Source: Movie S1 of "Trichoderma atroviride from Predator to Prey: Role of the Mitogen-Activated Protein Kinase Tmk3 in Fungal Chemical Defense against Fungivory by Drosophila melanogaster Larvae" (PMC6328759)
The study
The authors place Drosophila melanogaster larvae on colonies of the filamentous fungus Trichoderma atroviride, and compare the fungus's response to larvae with its response to cutting by a scalpel, in the wild type and in mutants lacking the MAP kinase Tmk3.

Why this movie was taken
It is a close-up record of larval behaviour on the mycelium, part of the basic description of the interaction. In these experiments third-instar larvae were put on colonies grown for 36 h in darkness on potato dextrose agar. The fungal strain is not stated for this movie; the text around it suggests wild type. The view is a single colour panel with no fluorescent marker described: the fine pale threads are fungal mycelium and the large yellowish body is a larva. The first and last frames show different positions, so the view or the larva may shift. Frame interval, playback speed and scale are not given, no clock is printed, and many frames are repeats.

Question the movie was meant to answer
What does a larva do when it is on the mycelium, and what, if anything, happens to the hyphae near it?

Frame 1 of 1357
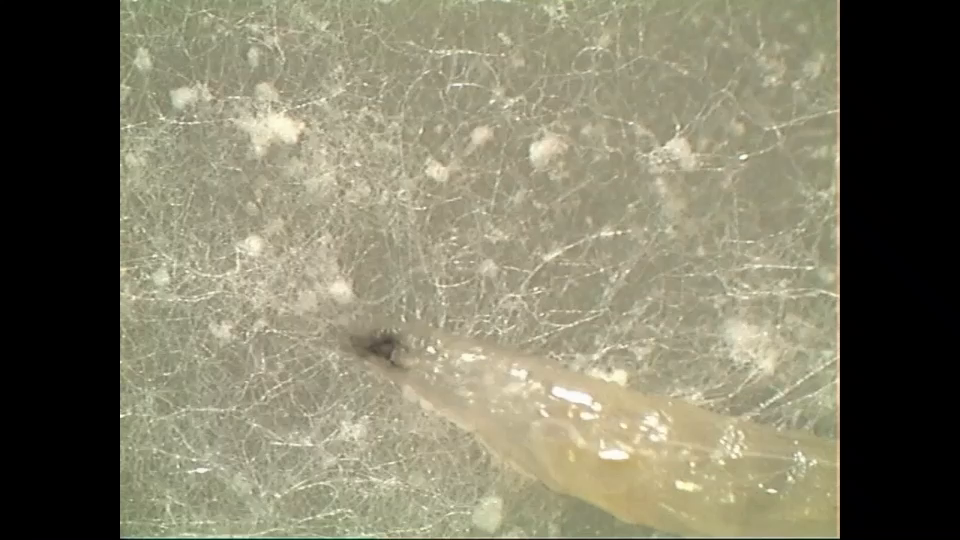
A third-instar Drosophila larva is resting its head on a living Trichoderma colony, a meeting of a possible grazer and its food. The tapered front end carries a dark, sclerotised feeding apparatus, the mouth hooks and the cephalopharyngeal skeleton behind them. Larvae normally extend and retract these hooks to rake food toward the mouth, and also anchor them to pull the body forward, so hook movement alone would not prove feeding.

The fungus is a network of branching, septate hyphae that grow at their tips and share cytoplasm through septal pores. In filamentous ascomycetes, a cut hypha loses cytoplasm until Woronin bodies plug the nearest pores. In T. atroviride, injury also triggers regrowth and conidiation through signals that include reactive oxygen species and MAP kinases, among them the stress-type kinase Tmk3. The experiment asks whether larval damage acts like a scalpel cut or adds animal-specific cues.

For now, the mouthparts lie at the mycelial surface and threads remain continuous around much of the body. The mat is uneven, with denser growth ahead of the head and scattered pale tufts, probably hyphal aggregates. A single frame cannot tell whether the sparser areas were grazed, or whether any hypha has been cut or eaten.

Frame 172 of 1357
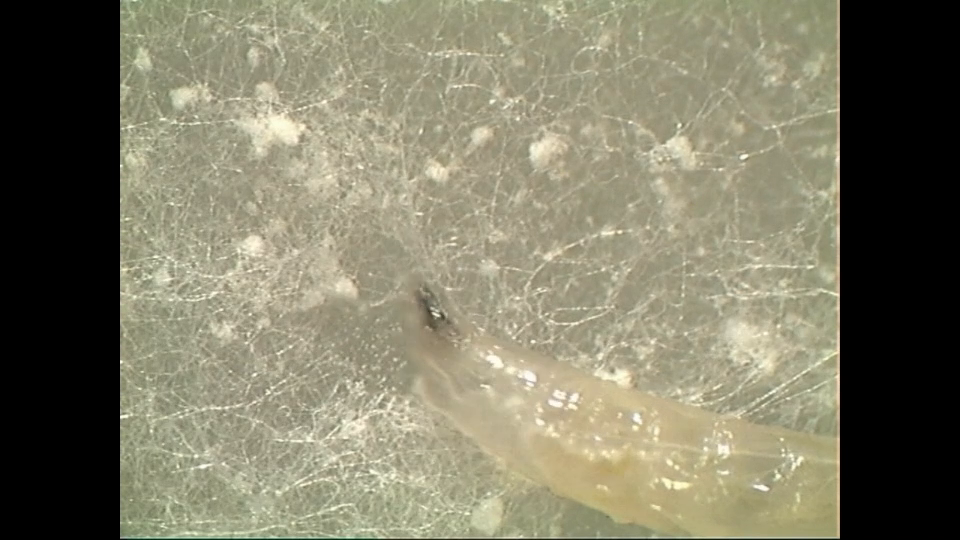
The larva is now working the colony with its head, and the mycelium is being lost where its mouthparts have been. It first reaches the dense growth beside a pale tuft, then draws back and leaves a dark, thread-poor patch, while threads at its edge tilt after the retreating head and a pale bunch gathers at the mouth. It extends into the mat again and finally bends its head the other way, exposing a wider clearing. The rest of the body stays nearly in place while the front segments stretch, shorten and swing, which argues against crawling. Larvae also sweep the head while paused to choose a direction (PMC3156121), and can drag the hooks as they do (PMC11265794), so the swings alone do not prove grazing; the bunching and clearing at the mouth make it the better reading.

The clearing persists and grows while tufts and hyphae well away from the animal stay unchanged, so the damage is local and mechanical. Probably the hooks rake and tear hyphae and the pharyngeal muscles suck in the pieces, though swallowing is not visible. Some aerial hyphae may instead be flattened or matted down by fluid. The bright specks left behind could be hyphal fragments, saliva or leaked cytoplasm. No fungal regrowth is visible yet.

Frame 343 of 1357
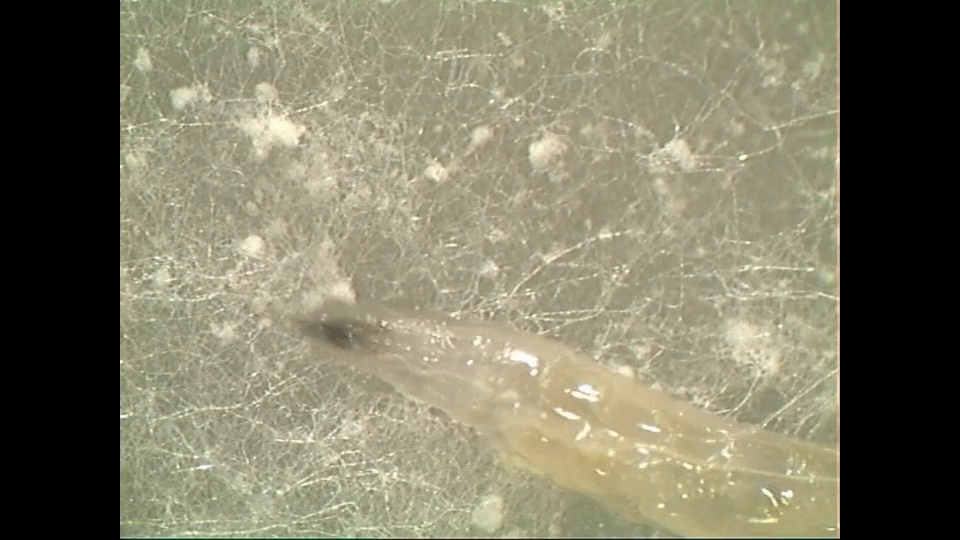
The larva keeps grazing by sweeping its head around a nearly fixed body. It curls back to the near margin of the clearing, where pale threads bunch beside its mouth, and probes there with hooks extended. It then swings across the bare patch and stretches to the far edge beside the pale tuft. Returning to both margins probably brings the hooks to uneaten hyphae; the anterior muscles shorten to curl the head, then body-wall contraction and internal fluid pressure extend it.

The clearing stays open, specks included, until the outstretched head covers it, so no rapid regrowth is seen. During the final reach, looped hyphae beside the body straighten and shift. Strain from pulling or body contact can thus spread beyond the mouth and the edge of the clearing. Whether those hyphae break or signal injury is not visible, nor is swallowing.

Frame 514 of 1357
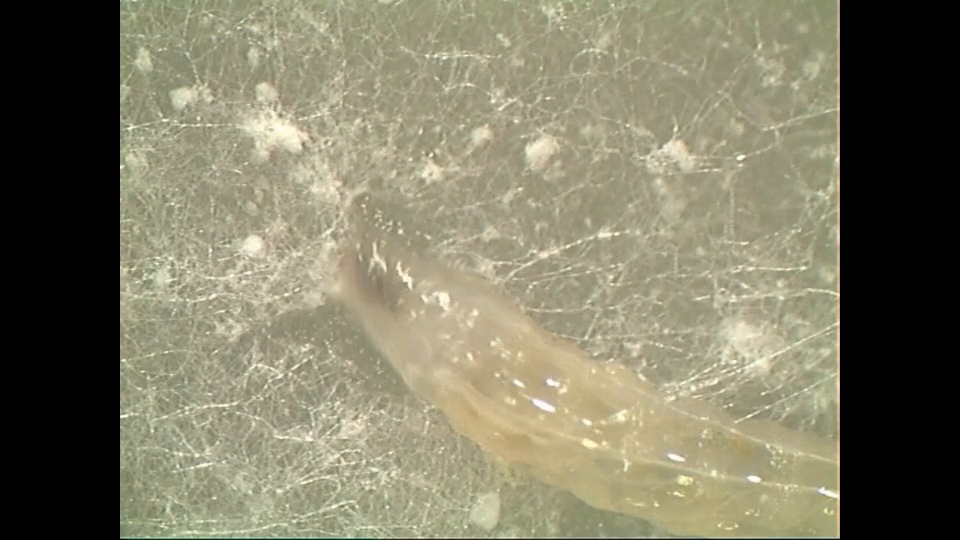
The larva completes two reach-and-withdraw strokes, each removing or flattening mycelium where the head has been. It first stretches past the pale tuft with its paired hooks protruding, then retracts to reveal that the bare patch now extends into mat that had been threaded. The front segments then curl across the tuft and lengthen into the dense growth on its other side. By the last frame the mouthparts have drawn back, apparently leaving a second speckled, thread-poor patch ahead of them, part of it on ground that was already sparse, while pale hyphae bunch against the side of the head.

As this second reach ends, the mat ahead is pulled toward the mouth by just under a tenth of a trunk width. A star-shaped tuft beyond it follows by less, and neither has sprung back by the last frame, whereas a rounded tuft to one side stays put. The front end therefore drags connected hyphae well past its reach, probably tearing or unseating some; swallowing remains unseen. Specks in both head-worked areas favour residue of feeding, such as saliva, fragments or leaked cytoplasm. The rear body advances little, again favouring grazing over crawling. The first patch does not refill, as expected if hyphal regrowth is much slower than these strokes.

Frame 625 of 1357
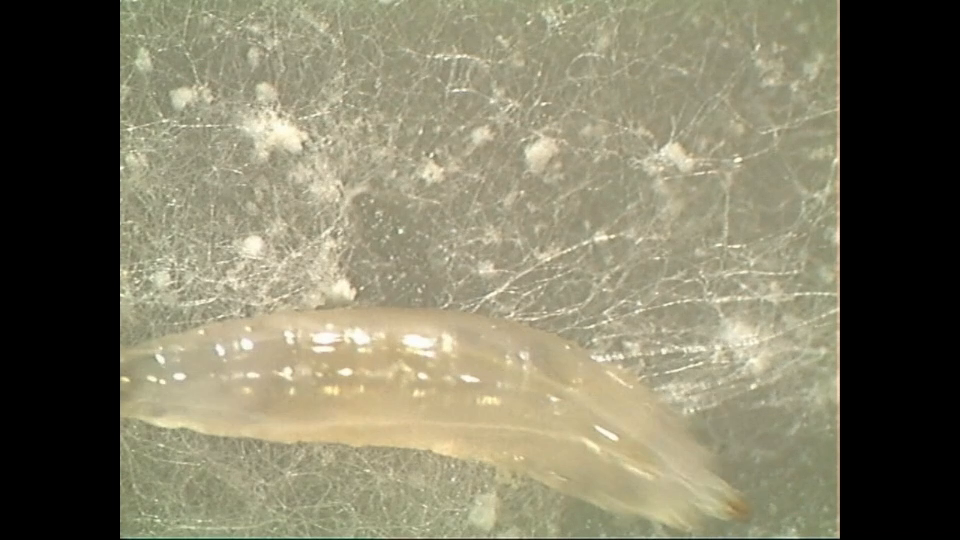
The larva switches from grazing on the spot to crawling. It swings its head off the second patch, back across the earlier clearing, and plants its mouth hooks in the mat beyond. The rear then follows, bringing the tail with its brownish posterior spiracles into view as the head leaves it. In Drosophila larvae, crawling uses contraction waves running from tail to head while the hooks anchor the front; here that wave is inferred from the tail's advance. The pale lines converging on the spiracles are probably the dorsal tracheal trunks.

With the head gone, the second patch is confirmed: it stays thread-poor and speckled, so the loss was not just shading by the body. Hyphae bunched by the head remain as a pale clump at its edge, direct support for raking. Threads beside the rear flank lie straight and shift as it passes, probably strained by contact. The bare agar behind the tail could be flattened or previously grazed. No regrowth is visible.

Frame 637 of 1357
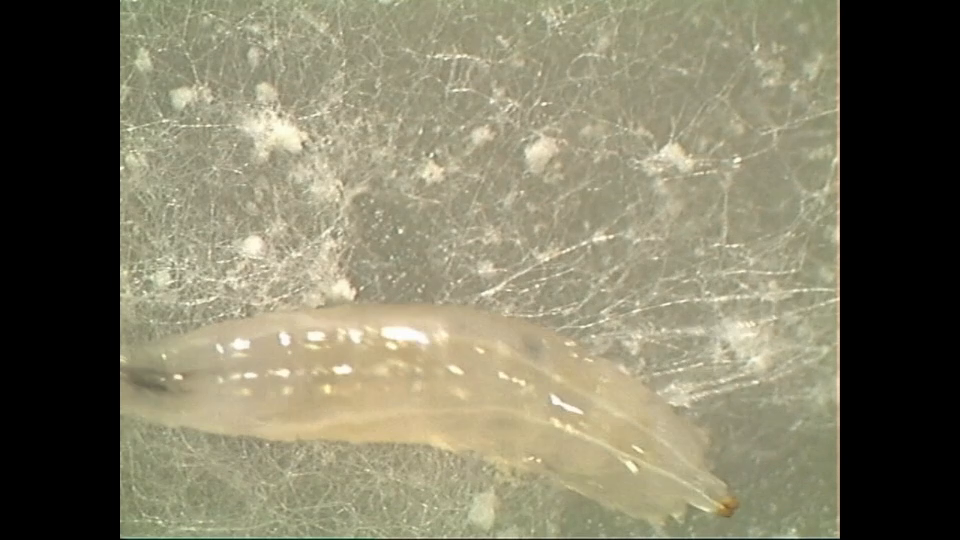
The larva shortens from both ends instead of completing another clear stride. The tail draws in first: the spiracles move a short way toward the head, and the rear segments become plumper. The front then pulls back, bringing the dark cephalopharyngeal skeleton into view inside broader anterior segments. Contracting longitudinal muscles probably telescope the segments, and the incompressible body fluid widens them.

The tail-first order fits the start of a crawling wave, but the head's withdrawal adds no forward progress. It may be a raking stroke or a pause before the next reach; the mouth hooks are out of view, so neither feeding nor anchorage can be judged. This makes the earlier switch to crawling look brief or incomplete.

Strained hyphae beside the rear flank shift slightly as the body wall moves, again a contact effect. The speckled patch and the raked clump stay as they were, so there is no visible fungal repair on this short scale.

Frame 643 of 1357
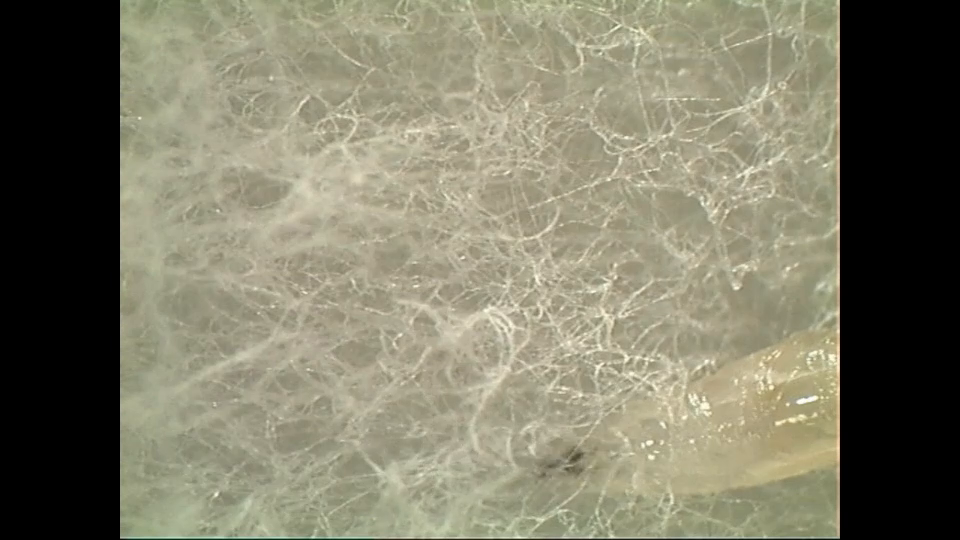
A larva now has its head pushed into deep, intact aerial mycelium, but this is a cut to another place or recording, so the sudden change in the mat is not fungal growth. The earlier larva held its shortened posture until the cut, leaving open whether that withdrawal was a raking stroke or a pause. Whether this is the same animal or colony is unknown.

Here the hyphae form a tall, loose web of loops and thicker strands, probably bundled hyphae. Threads cross over the front segments and partly veil the dark mouthparts, so the larva is working within the mat rather than only on its surface. Drosophila larvae commonly burrow head-first into soft food, and this posture would put the hooks among many hyphae at once.

The web ahead of the mouth is continuous, with no obvious clearing. The sparser zone beside the body could be grazed, flattened or naturally thin; neither cutting nor swallowing is visible yet.

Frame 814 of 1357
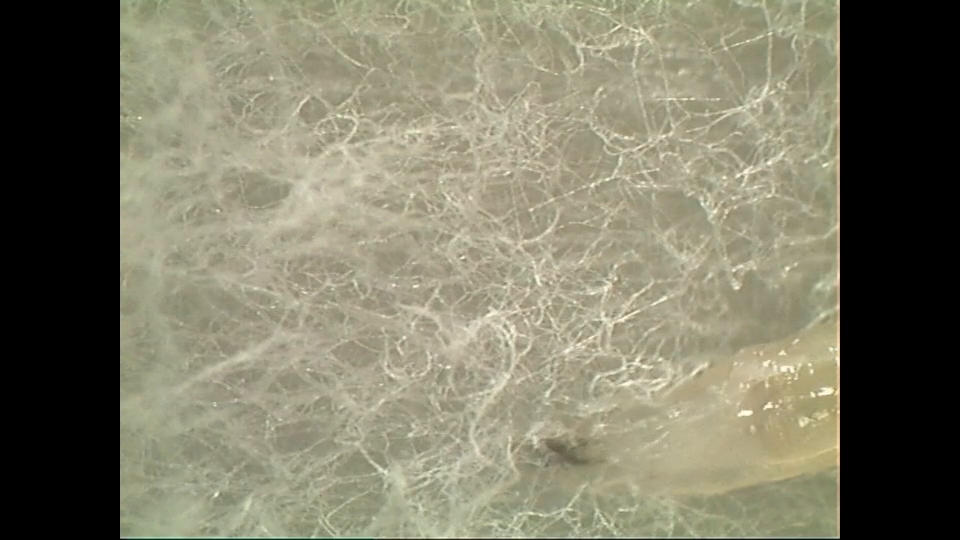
The larva makes a full raking stroke in this mat: it pulls its head far back, turns it briefly toward one flank, then extends again to almost the same place. During withdrawal, hyphae ahead and below are drawn into taut lines converging just at the mouth, direct evidence that the retreating front end drags them, whether held by the hooks or stuck to the moist cuticle. The anterior segments shorten and broaden around the dark mouthparts, then lengthen again, probably by muscle contraction followed by pressure-driven extension.

Where the head has withdrawn, a thread-poor gap opens, and the returning head occupies it. Fewer threads now veil the front segments, while hyphae beside the flank are bunched aside and one is newly straight. Some hyphae were therefore probably torn or pulled away, but others were only displaced: the thick looped strand ahead is tugged during withdrawal, then largely springs back. Hyphal elasticity may thus limit how much each stroke breaks.

Returning to the same spot favours feeding over crawling, though swallowing remains unseen. The distant web is unchanged, with no visible fungal response.

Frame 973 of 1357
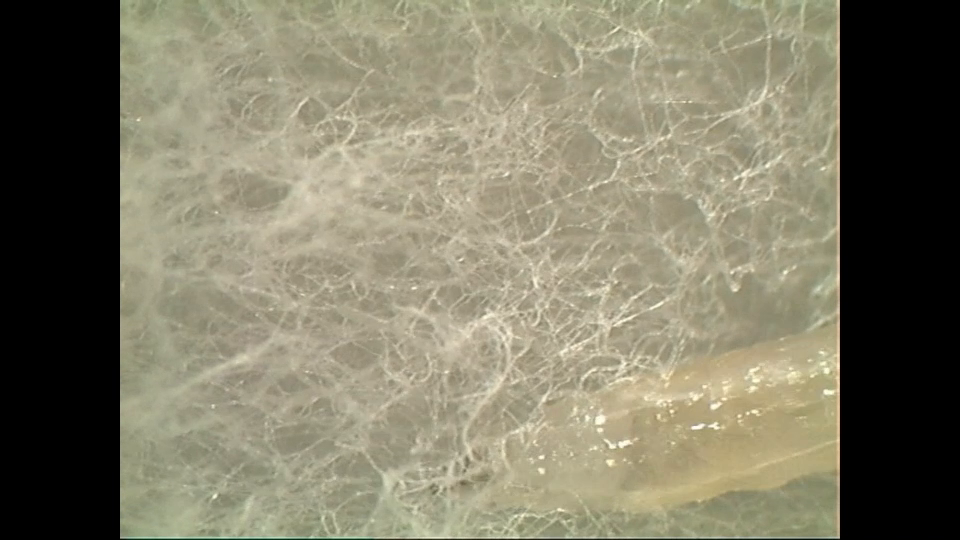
The larva now burrows forward, combining short mouthpart strokes with real progress into the mat. The head first turns slightly toward the flank-side hyphae, then pushes ahead beneath the thick looped strand, holds with a small backward tug, and makes a longer reach. The broader segments behind follow, so the return-to-one-spot feeding of the last note has given way to feeding and locomotion together. Probably the hooks grip hyphae or agar as anchors while contracting segments draw the body up; the same grip could tear food loose.

The mouthparts are veiled again, with threads crossing them and converging there. The looped strand bends at its lower end but stays visibly continuous as the head passes, so many hyphae yield rather than break. Beside the flank, the bunched loops are pushed aside and partly covered by the advancing body, so their disappearance is not evidence of grazing. Swallowing remains unseen, and the distant web shows no visible response.

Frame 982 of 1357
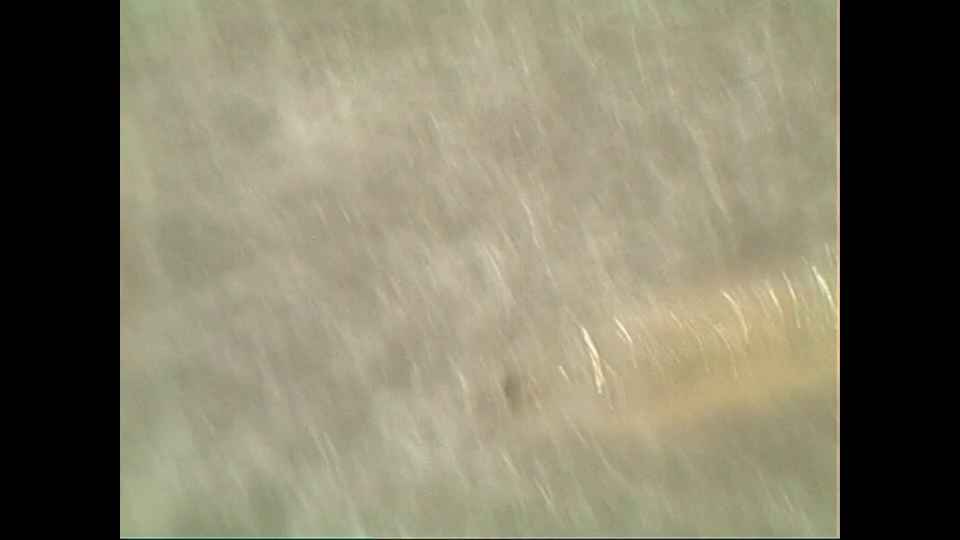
Neither the larva nor the colony shows a biological change that can be read here. Mycelium and body are smeared together along nearly the same direction, so the plate or camera was moved. A crawling or recoiling larva would move relative to the hyphae around it and strain mainly those in contact, whereas here even distant threads shift with the animal. The apparent loss of fine hyphae is therefore blur rather than grazing, collapse of the mat or a wound response.

The larva's dark mouthparts remain faintly visible at its front end, still next to mycelium, but whether the hooks are gripping, raking or at rest cannot be told. The forward burrowing described earlier still stands, because it was judged against the looped strand. Any further progress will have to be measured against hyphae too, since the larva's place in the view no longer reports its own movement.

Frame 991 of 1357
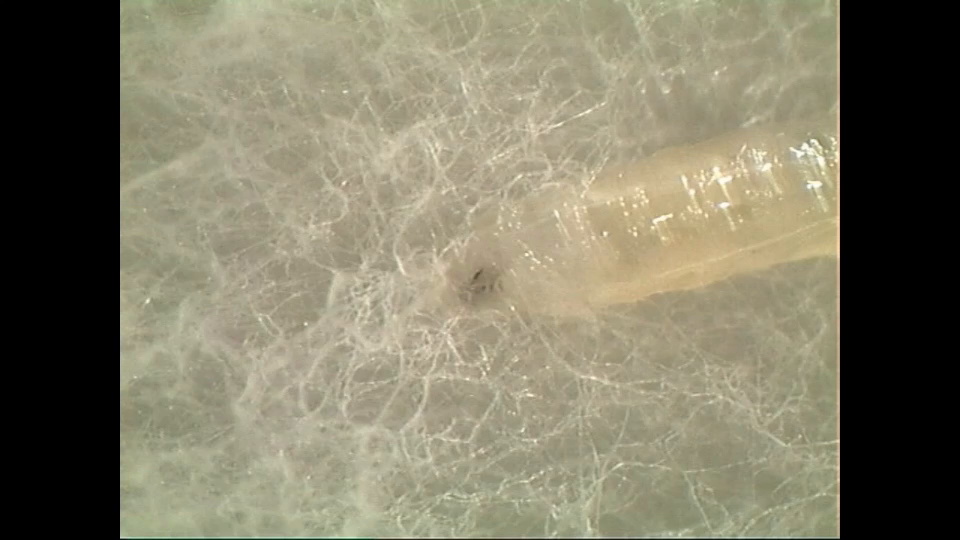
The larva has drawn its head back through the mat while the view was shaking. Judged against the looped strand and the web around it, the mouthparts now lie about two-thirds of a trunk width behind where they were last clearly seen, close to where the forward reach began, and the front segments are shorter and blunter. Much of that burrowing gain was therefore head extension, now reversed, probably by longitudinal muscles telescoping the front. It could be an ordinary raking backstroke or a recoil from the disturbance; the blur hides its timing, so the two cannot be separated.

Where the mouthparts had been working, pale threads lie bunched and looped just ahead of the head, probably because the hooks dragged them or the head pushed them together, although natural bundling could look similar. Thicker strands nearby stay continuous, and no cleared patch like that in the first scene is visible. Beside the flank behind the head the mat is sparser, from grazing, pressing by the body or thin growth.

The animal is still head-first in a living, continuous mat, and fine hyphae reappear everywhere as the shaking stops, which supports blur rather than grazing or a wound response as the cause of their apparent loss. Swallowing cannot be judged here.

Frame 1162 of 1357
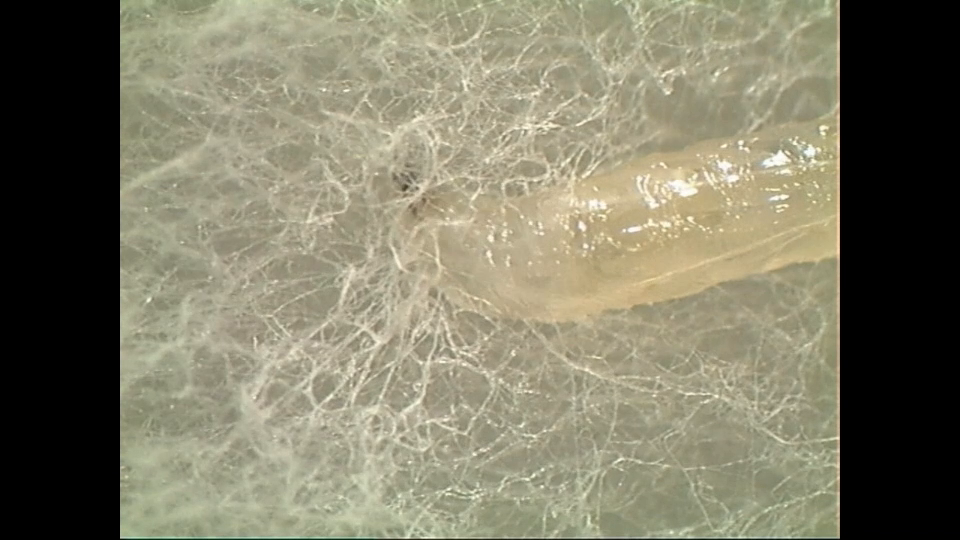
The larva drives its head deep into the hyphae, then pulls back and swings to a fresh site, raking a sheaf of mycelium with it. The front segments first narrow and lengthen over several frames, until threads cross the mouthparts. They then shorten and bend toward the other flank in a quicker sweep, before reaching into the mat near the thick looped strand. The body behind makes little progress relative to the hyphae, so this again looks more like grazing than crawling.

As the head withdraws, loops around the first site straighten into taut lines. They stay taut after the mouthparts have moved on, converging on the side of the front segments. Convergence therefore need not mean the hooks are gripping; hyphae are probably also snagged on, stuck to or pinned by the moist cuticle. Many remain visibly continuous under this pull, though some may have torn. Swallowing, leakage and any wound response remain unseen.

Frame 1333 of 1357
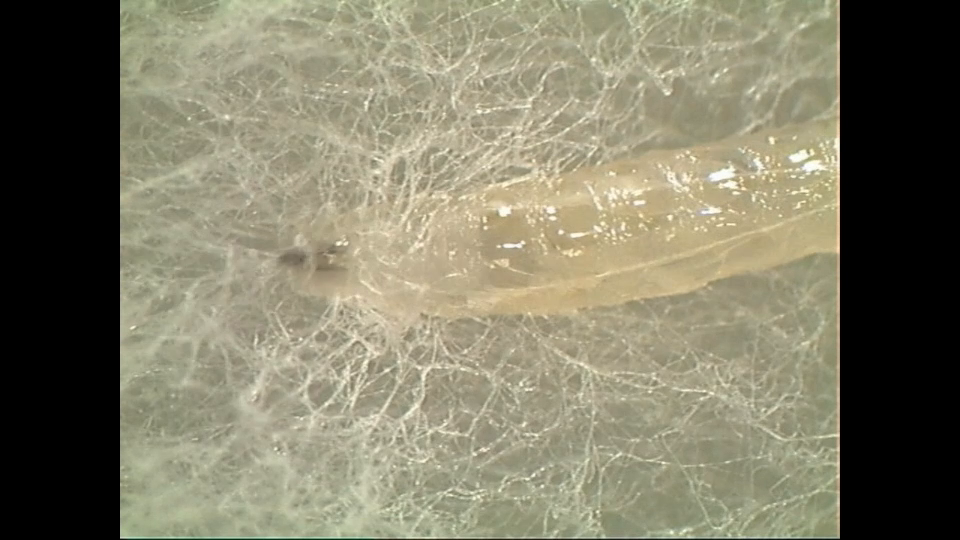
The larva leaves the site near the looped strand and surges ahead, shifting from side-to-side raking back to burrowing. Its head first swings slowly into line with the body, with threads bunched around the dark hooks. The anterior segments then slide forward quickly and the broader segments follow, so the animal gains ground against the surrounding hyphae. Probably the hooks grip the bunched mycelium or agar while segmental muscles bring the body up, though the same grip could gather food. By the end the mouthparts have begun to slide back, with a strand pulled straight ahead of them, so a new backstroke is starting.

The sheaf that had been stretched against the side of the head slackens into loops as the front passes, and threads on the other flank are swept back along the body and lie over the cuticle. Much of that strain was therefore elastic. Hyphae still span the site the head left, with no bare patch like those in the first scene, so contact here displaced more than it visibly removed. Some breakage may be hidden; swallowing and fungal repair remain unseen.

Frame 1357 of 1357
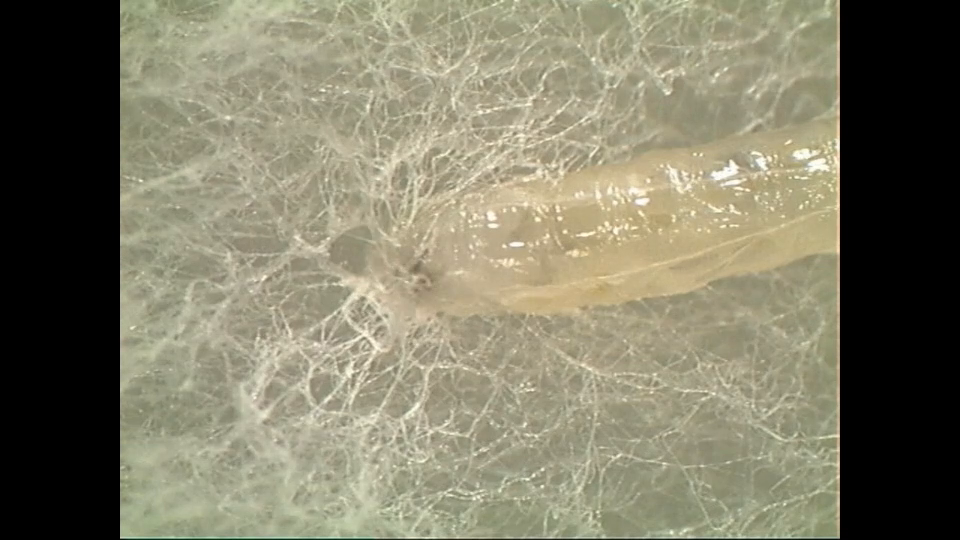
The larva ends by pulling its head sharply back into its front segments, raking hyphae with it and opening a small hole in the mat. The dark mouthparts retreat and turn toward one flank, mostly in a quick stroke, then nearly hold still. The body farther back stays in place against the mycelium, so longitudinal muscles are probably telescoping the anterior segments, leaving a blunt front. Part of the forward gain in my last note was therefore head extension rather than lasting burrowing.

Where the head had been, a smooth, nearly thread-free gap remains, crossed by a few fine strands. Hyphae at its rim bunch into thick cords, and those on the turned-to flank are drawn toward the mouth. The hooks probably dragged and tore some hyphae, although parting, compression or wetting by saliva could also open it. This scene thus does show local clearing, smaller than in the first. Swallowing, cytoplasmic leakage and fungal repair remain unseen, and Tmk3 signalling cannot be judged here.

